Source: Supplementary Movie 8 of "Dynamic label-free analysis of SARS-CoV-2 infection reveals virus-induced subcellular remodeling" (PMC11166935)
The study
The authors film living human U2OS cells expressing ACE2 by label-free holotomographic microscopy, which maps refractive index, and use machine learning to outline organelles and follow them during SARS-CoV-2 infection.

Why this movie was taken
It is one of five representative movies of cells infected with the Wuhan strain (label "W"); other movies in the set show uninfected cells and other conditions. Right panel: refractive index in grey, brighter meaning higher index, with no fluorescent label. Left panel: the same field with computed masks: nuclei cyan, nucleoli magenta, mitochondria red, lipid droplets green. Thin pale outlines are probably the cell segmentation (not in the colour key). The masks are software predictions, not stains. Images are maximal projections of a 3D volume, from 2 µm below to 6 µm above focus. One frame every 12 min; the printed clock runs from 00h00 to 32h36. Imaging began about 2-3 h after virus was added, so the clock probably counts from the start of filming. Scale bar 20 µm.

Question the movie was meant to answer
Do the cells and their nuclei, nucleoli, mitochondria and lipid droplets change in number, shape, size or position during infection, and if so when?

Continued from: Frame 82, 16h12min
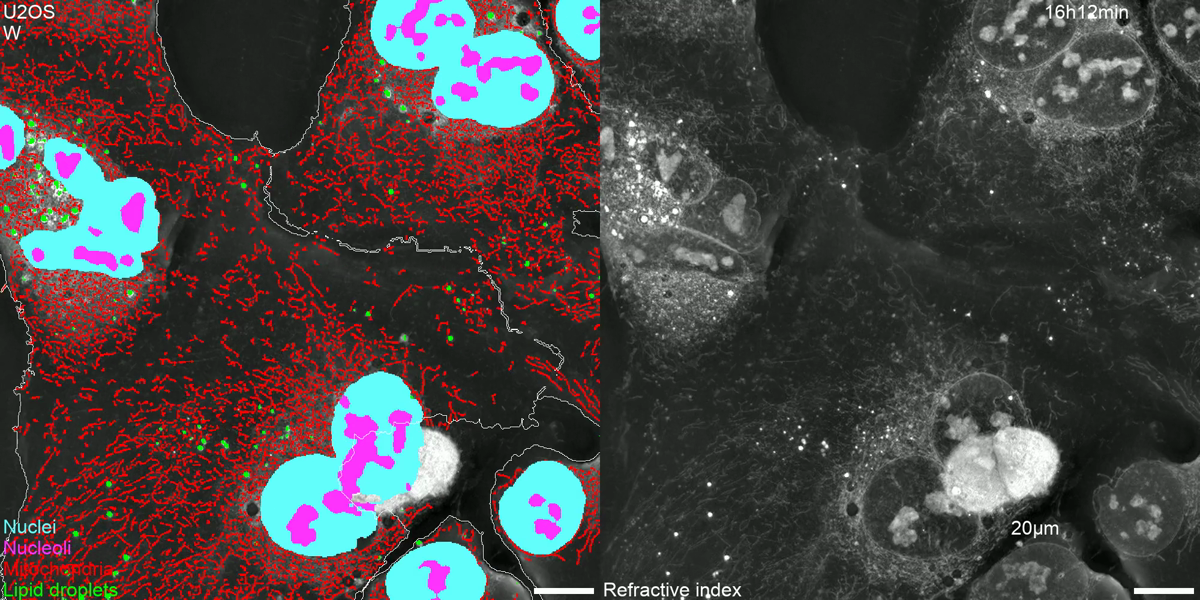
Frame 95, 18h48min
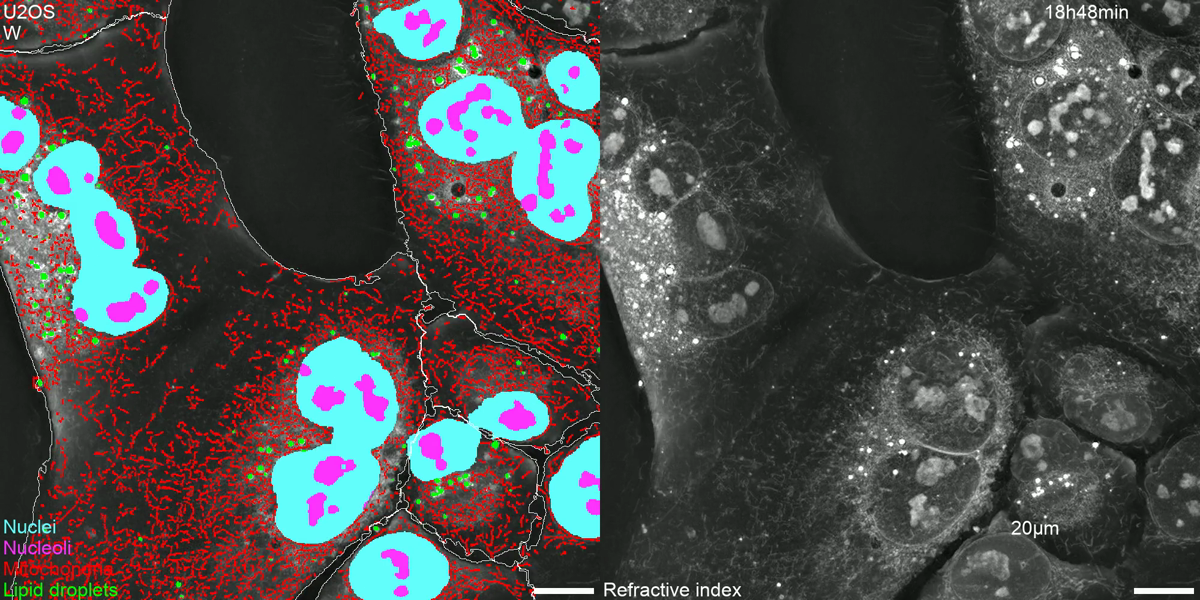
The left-hand group probably fuses twice more. Between 17h00 and 17h36 the ridge and cleft separating it from the binucleate cell disappear from the refractive index itself, and mitochondria spread across the site. Over the same half hour the lower-left cell loses its separation from the group, and coarse droplets move past the old line into its cytoplasm. All nuclei stay distinct. Spike on the surface could drive this, although very thin overlap would look similar.

The rounded daughters flatten between 17h00 and 17h36, each with nucleoli and spreading mitochondria. One shows a small round body beside its nucleus at 17h24, and its nucleus looks lobed by 18h12, so the slow mitosis may have missegregated chromosomes. They sit beside the binucleate cell behind a clear border, most droplets in the lower daughter, as the uneven split at 14h00 foreshadowed. The binucleate cell's nuclei emerge intact, and its mitochondria and droplets gather closer around them.

In the upper-right group, droplet area rises about fourfold from 16h12 to 18h24 around the nuclei. In other work, SARS-CoV-2 increases lipid droplets in several human cell types (PMC7773323). Infection is therefore a good candidate, but stress and droplets arriving with cells from outside the field could contribute.

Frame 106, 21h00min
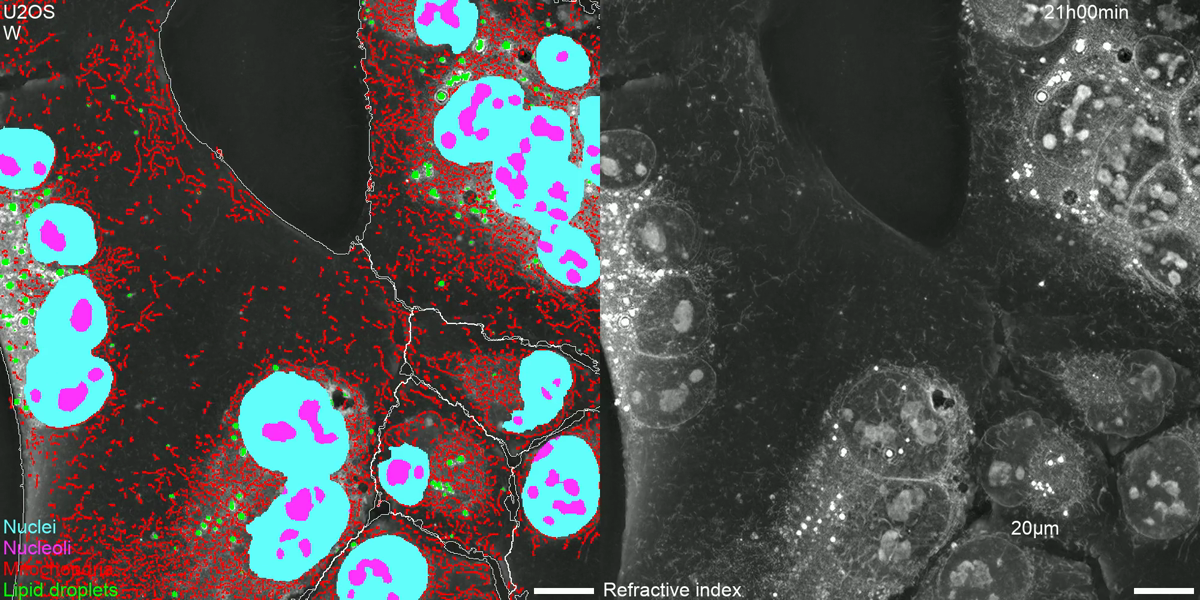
The thin sheet between the left-hand group and the binucleate cell is losing its mitochondria. By 21h00 only scattered threads and fragments remain there, while dense networks persist around both sets of nuclei. The two sets shift together and stay about 50 µm apart, so stretching between them need not be involved; motor transport toward the nuclei is likelier, and mitochondrial loss is not shown. No border has reappeared across this sheet for more than three hours. Fusion is therefore more plausible, although thin overlap remains possible, and the nuclei stay separate.

A new vacuole beside the binucleate cell's upper nucleus grows from about 19h12 into a larger, irregular compartment, perhaps by endosomal swelling or fusion. Vacuoles beside the left-hand nuclei appear and vanish within about an hour, so vacuolation is dynamic rather than steadily progressive.

In the upper-right group, more nuclei press together amid abundant droplets. A syncytium is possible, but nuclei arriving from beyond the field could simply reflect crowding. The two recent daughters remain separate and well spread.

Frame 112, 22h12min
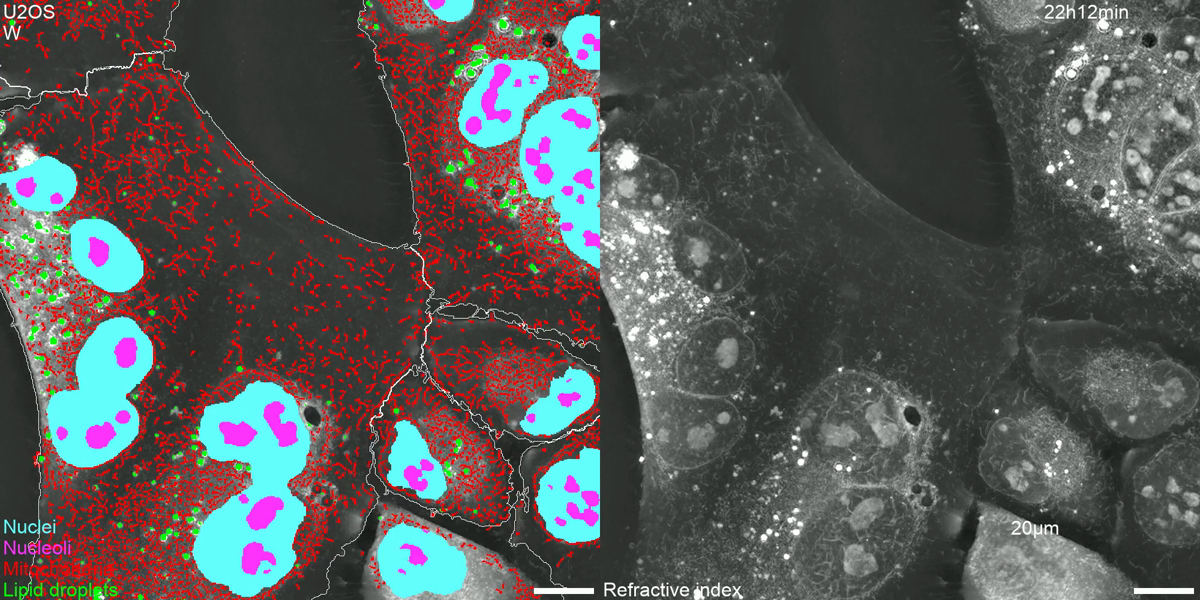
The left-hand and binucleate nuclei move toward each other across the shared sheet, shrinking a gap of about 47 µm to about 21 µm in little more than an hour, after keeping their distance for the previous two. In syncytia, dynein and microtubules can gather nuclei this way. With still no border resolved between the two sets, fusion gains support, but migration of overlapping cells could do the same. The nuclei stay distinct, with discrete nucleoli.

Short mitochondrial segments spread back through the sheet, especially near its concave free edge, so its earlier depletion was redistribution rather than a progressive loss. Whether their shortness reflects fission is unclear, because the masks break up threads in thin cytoplasm. The sheet extends toward the upper-right group as that group withdraws. A cleft still separates the left-hand group from the cell above, visible at 21h12 as well as 22h12, so that neighbour has not joined.

The cell below the two recent daughters thickens sharply and pulls in within the last 12 minutes, perhaps entering mitosis, though stress-induced retraction is possible. The vacuole beside the binucleate cell's upper nucleus persists, and a foamy cluster of small compartments forms beside its lower nucleus.

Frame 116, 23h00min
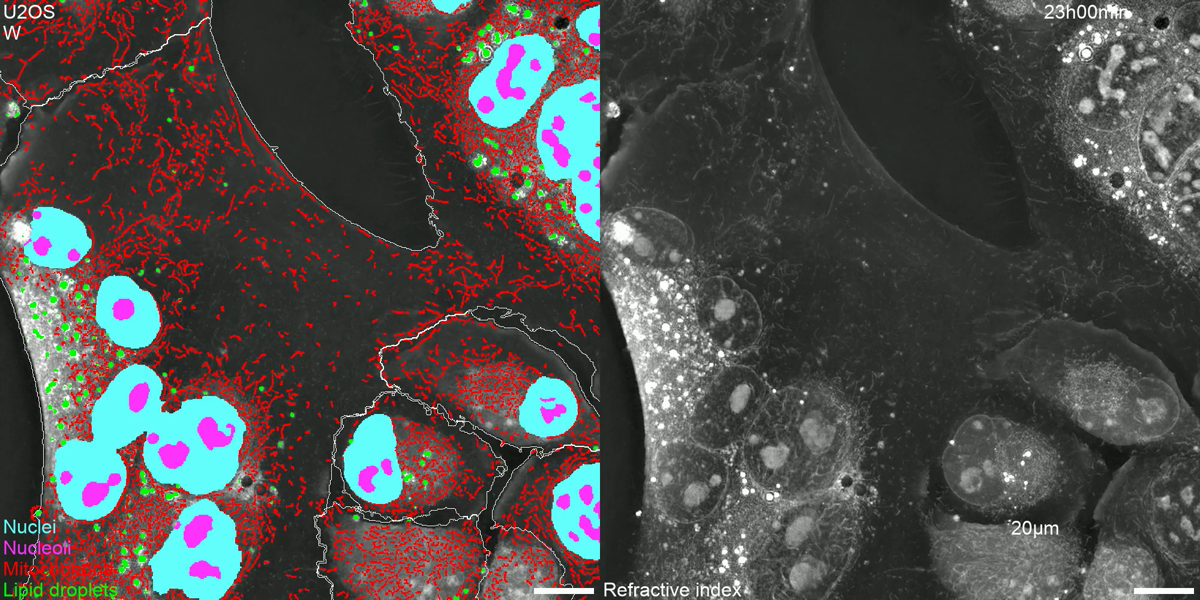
The two nuclear sets in the shared sheet complete their approach: the gap closes steadily over 48 minutes until the binucleate cell's upper nucleus presses against the left-hand pair, with droplets caught between them. Each keeps its envelope and nucleoli, so the bridged mask is not nuclear fusion. Gathering without an intervening border strengthens the case for a syncytium, perhaps driven by dynein on microtubules, but overlap is not excluded. Mitochondria again thin out in the middle of the sheet and crowd around the nuclei.

The thickened cell below the recent daughters probably divides. It brightens and rounds through 22h24, shows a second lobe by 22h36, and is replaced by two flattening bodies by 22h48. No metaphase plate or daughter nuclei are resolved.

The vacuole beside the binucleate cell's upper nucleus vanishes within 12 minutes, perhaps by exocytosis or collapse, while the smaller foamy cluster persists. The border with the upper-right group is lost from 22h36, but segmentation alone cannot show fusion there.

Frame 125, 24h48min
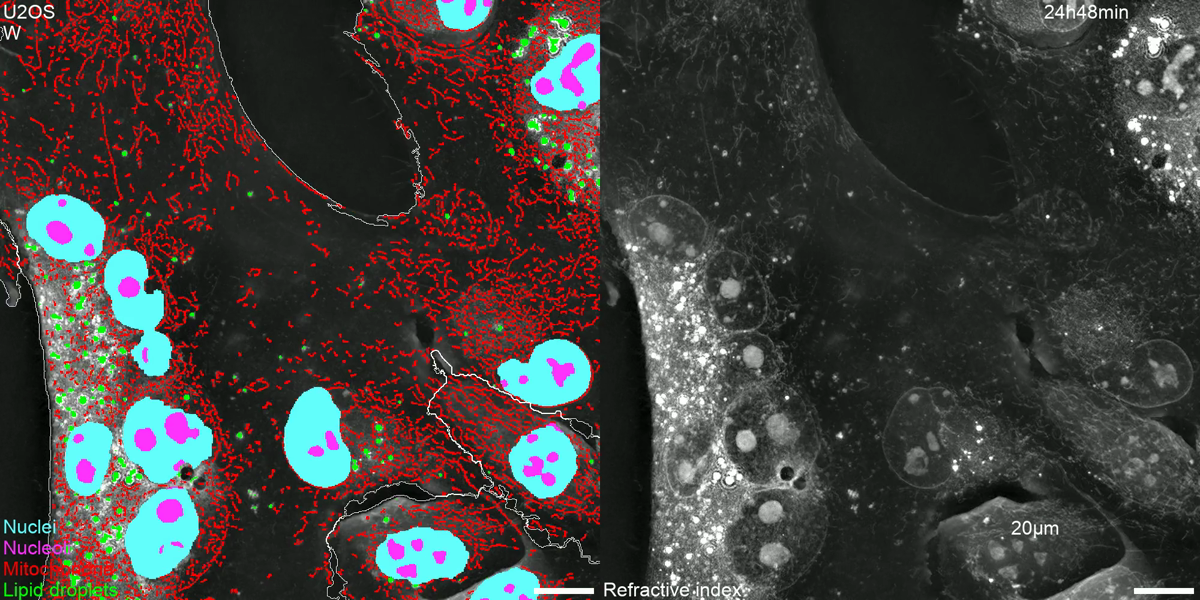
The recent daughters are probably fusing into the shared sheet. The lower daughter's edge toward the sheet is already indistinct. The upper daughter's raised margin, sharp at 23h24, disappears from the refractive index itself by 23h36, and its cytoplasm flattens as mitochondria spread across the former border, while each nucleus stays distinct. Spike–ACE2 contact could drive this, as in other work, but very thin overlapping margins would look similar. From 24h24 a cleft opens along the upper daughter's flank, so its fusion is less secure than the lower one's. The cleft to the cell above the left-hand group also vanishes between 24h00 and 24h12.

In the left-hand group, nuclei line up beside the droplet-packed cytoplasm, and several nucleoli become rounder and smoother. Reduced ribosomal gene transcription is possible; the upper-right nucleoli stay elongated.

The cells below gain nuclei with nucleoli at 23h12, supporting the division reported earlier; one remains clearly bordered. A cell at the right edge contracts by 23h48, with retraction fibres at 24h12, and respreads by 24h48, but division is not resolved.

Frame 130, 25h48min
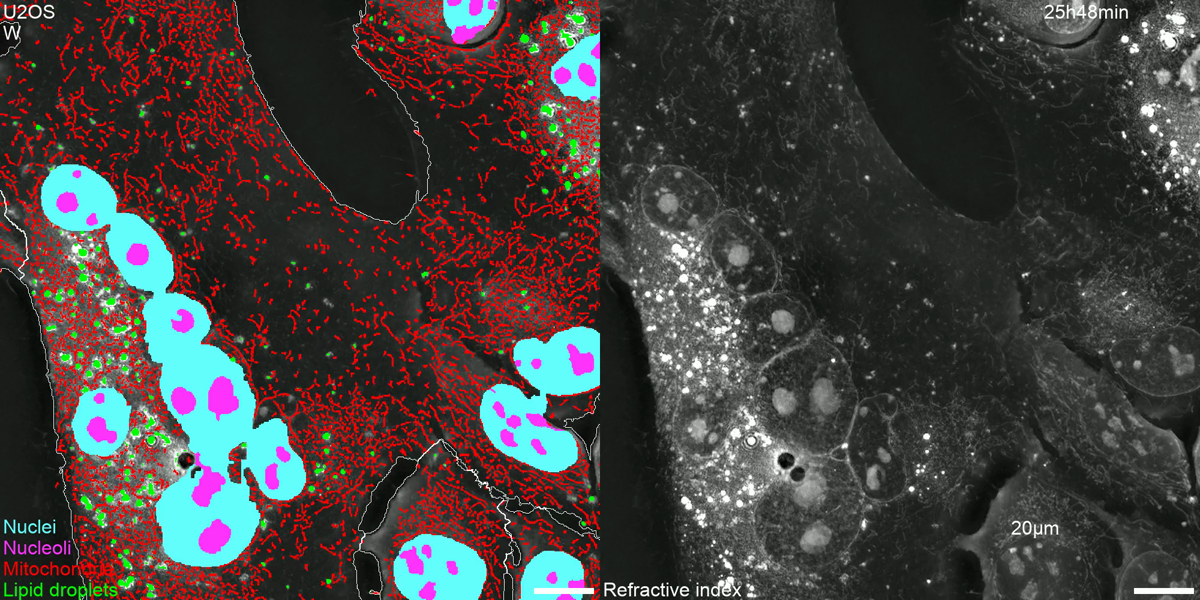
The shared sheet draws in another nucleus. The lower recent daughter's nucleus crosses the roughly 20 µm gap to the row along the droplet-packed cytoplasm, while the row also shifts toward it. By 25h36 they press together, with its droplets and mitochondria following. This one-hour approach through cytoplasm with no raised edge strengthens the case for fusion after 24h, and dynein on microtubules probably does the pulling. The bright cytoplasm beside the two persistent vacuoles, where strands converge, could be a centrosome hub, though that is a guess.

Nuclear envelopes stay distinct, with bright cytoplasmic seams squeezed between them, so the continuous nuclear mask is not nuclear fusion. The arriving nucleus narrows as it packs in; its sharper mask shrinkage at 25h24 is undercalling, because the envelope and some nucleoli lie outside the mask.

The droplet-rich cytoplasm broadens and its droplets spread apart, suggesting flattening rather than lipid loss. A slit-like cleft lengthens between the sheet and the upper daughter at 25h12–25h36 and narrows by 25h48. Because cytoplasm looks continuous beyond its end, it could be a hole in joined cytoplasm or two overlapped cells parting. The right-edge cell between the daughters keeps its own margins and several angular nucleoli, so its fusion is not shown.

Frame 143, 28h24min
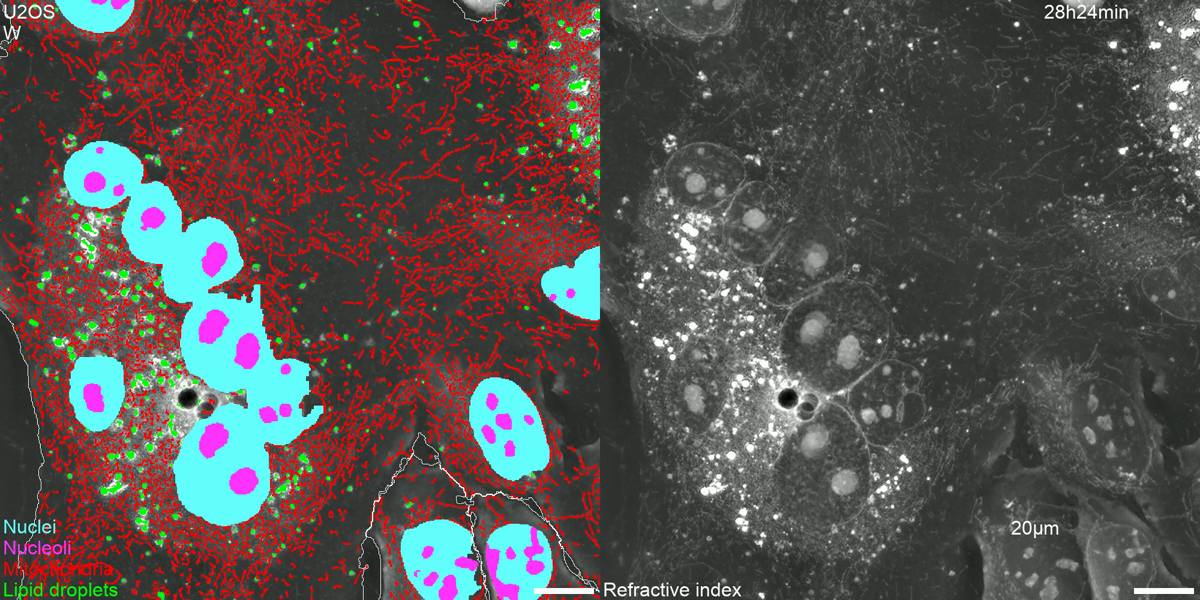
The sheet closes its large opening while the nuclei settle around a shared centre. The gap toward the upper-right group narrows from 26h12 and is gone by about 28h00, and thread-like mitochondria fill the cytoplasm above the row of nuclei. The slit beside the upper daughter closes by 26h12, and long mitochondria then extend from its perinuclear cluster into the sheet, which favours a joined cytoplasm there. This coverage probably combines lamellipodial spreading with further joining, but overlap remains possible.

The row bows outward into an arc around the droplet-packed cytoplasm, with the lower nuclei pressed around the vacuoles and converging bright strands. This geometry supports the centrosome-hub guess, though no centrosome is resolved. Nuclear envelopes remain distinct.

The newly arrived nucleus changes its nucleoli: two elongated bodies at 25h48 become progressively rounder by 28h24 while hardly changing in area, about 13 and 24 µm² at the end. The bordered lower-right cells keep four or five smaller, angular nucleoli per nucleus. Reduced ribosomal gene transcription in the shared cytoplasm could explain this, as could virus-induced nucleolar stress; the pair is not yet coalescing. The nearest right-hand cell's facing edge fades, but fusion there is uncertain.

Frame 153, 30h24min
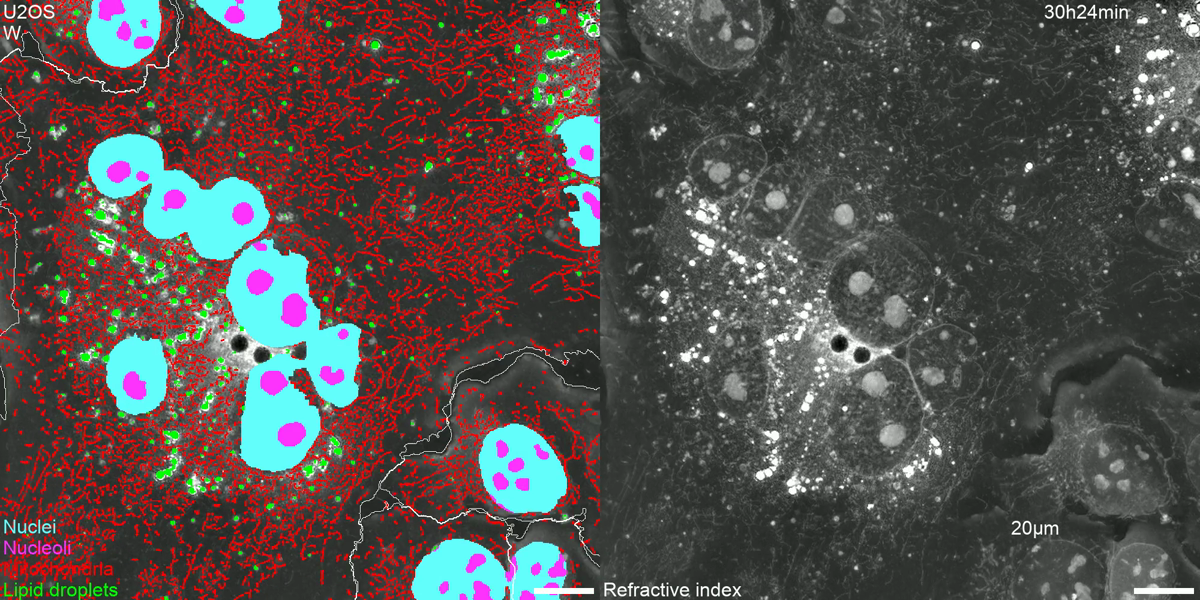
The nearest right-hand cell parts from the sheet, so its fading edge was probably thin overlap rather than fusion. A raised margin appears by 29h00, a cleft is wide open by 29h24, and the cell still has its own border at 30h24. Actomyosin contraction probably pulled the overlapping edges apart, a reminder that a missing border alone cannot prove fusion.

In the sheet, the nuclear arc and bright hub shift together, envelopes still distinct, as expected if microtubules link them. Two vacuoles become similarly sized by about 29h00 and a third forms where the strands meet, perhaps by endosomal swelling.

In the last nucleus to join, two close nucleoli coalesce. They touch at about 28h36, form one elongated body by about 29h12 and round up by 29h48. The product, about 38 µm² just after joining, matches the sum of the pair, so this is fusion rather than loss of one; nucleoli behave like liquid droplets in other work. The sheet's nucleoli are mostly one or two round bodies per nucleus, while the separated cell keeps about five, so a response specific to the shared cytoplasm, perhaps reduced ribosomal transcription, remains plausible.

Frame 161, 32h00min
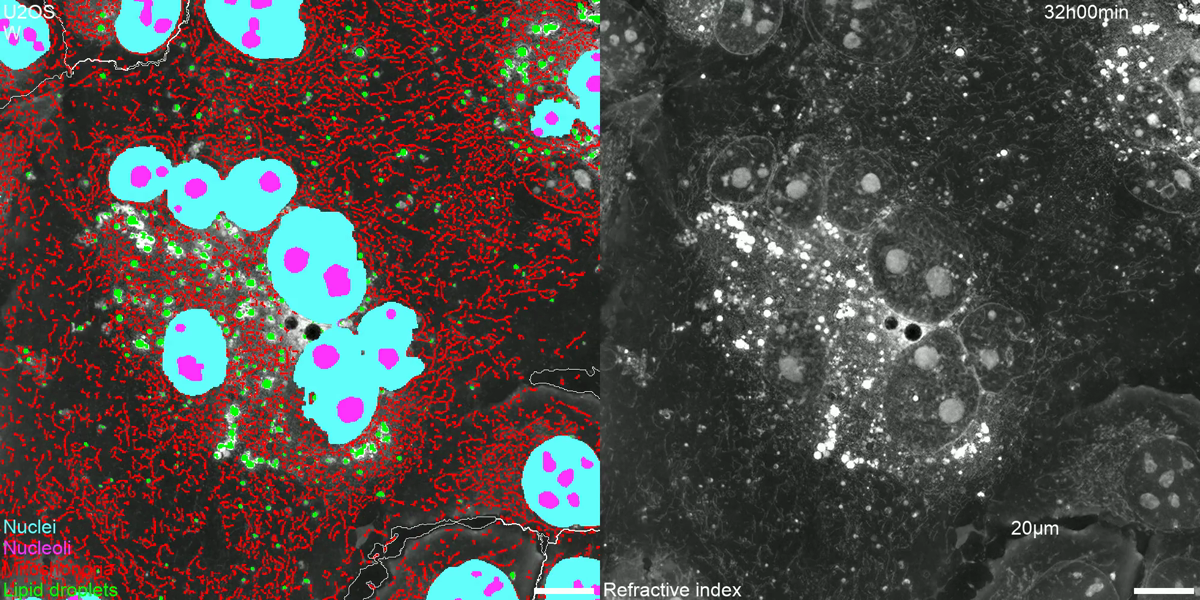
The sheet moves its nuclei as one linked group. The bright hub travels nearly 20 µm toward the right-hand cell, and the nuclei beside it and the lone nucleus on its far side follow, keeping their distances from it. The far end of the arc lags, so the arc swings slightly around the hub. Microtubules spreading from clustered centrosomes would hold nuclei this way, with dynein probably pulling. This strengthens the case for one shared cytoplasm. Nuclear envelopes stay distinct where the masks merge.

At the hub, one vacuole shrinks within about half an hour from 30h36 and the third is no longer visible by 32h00, while another persists. Partial emptying or fusion could explain this.

The nearest right-hand cell loses much of its computed outline from 31h12 but keeps a raised leading margin, so renewed overlap is likelier than fusion. Its several angular nucleoli still contrast with the sheet's few, mostly round ones, so the proposed nucleolar response persists without visibly progressing.

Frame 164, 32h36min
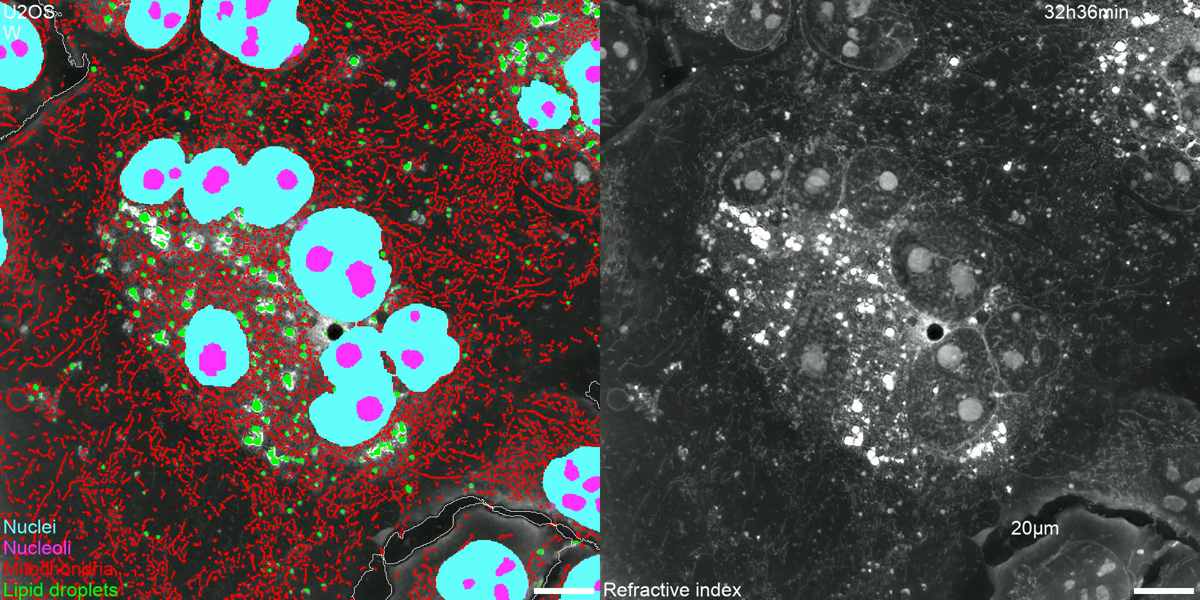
The shared sheet keeps carrying its nuclei as one assembly toward the right-hand cell. The hub advances about 7 µm in 36 minutes; the nuclei beside it and the lone nucleus keep pace, while the arc's far end again lags slightly. Nearby cells shift the same way, so tissue movement may contribute, but the fixed spacing still fits nuclei tethered to clustered centrosomes. A mask gap now opens along the seam between two nuclei, confirming separate envelopes.

At the hub, the smaller vacuole fades by 32h24 and is gone by 32h36, probably emptying or collapsing, since its neighbour does not clearly enlarge. The lower cells' cleft widens beneath a thick, raised margin, probably through actomyosin retraction, so these cells remain outside the sheet.

The sheet ends the movie multinucleate, with mitochondria extending into its periphery, droplets gathered inside the nuclear arc, and few, mostly round nucleoli. Spike-driven fusion is the likeliest explanation, but this movie shows neither virus nor cytoplasmic mixing.

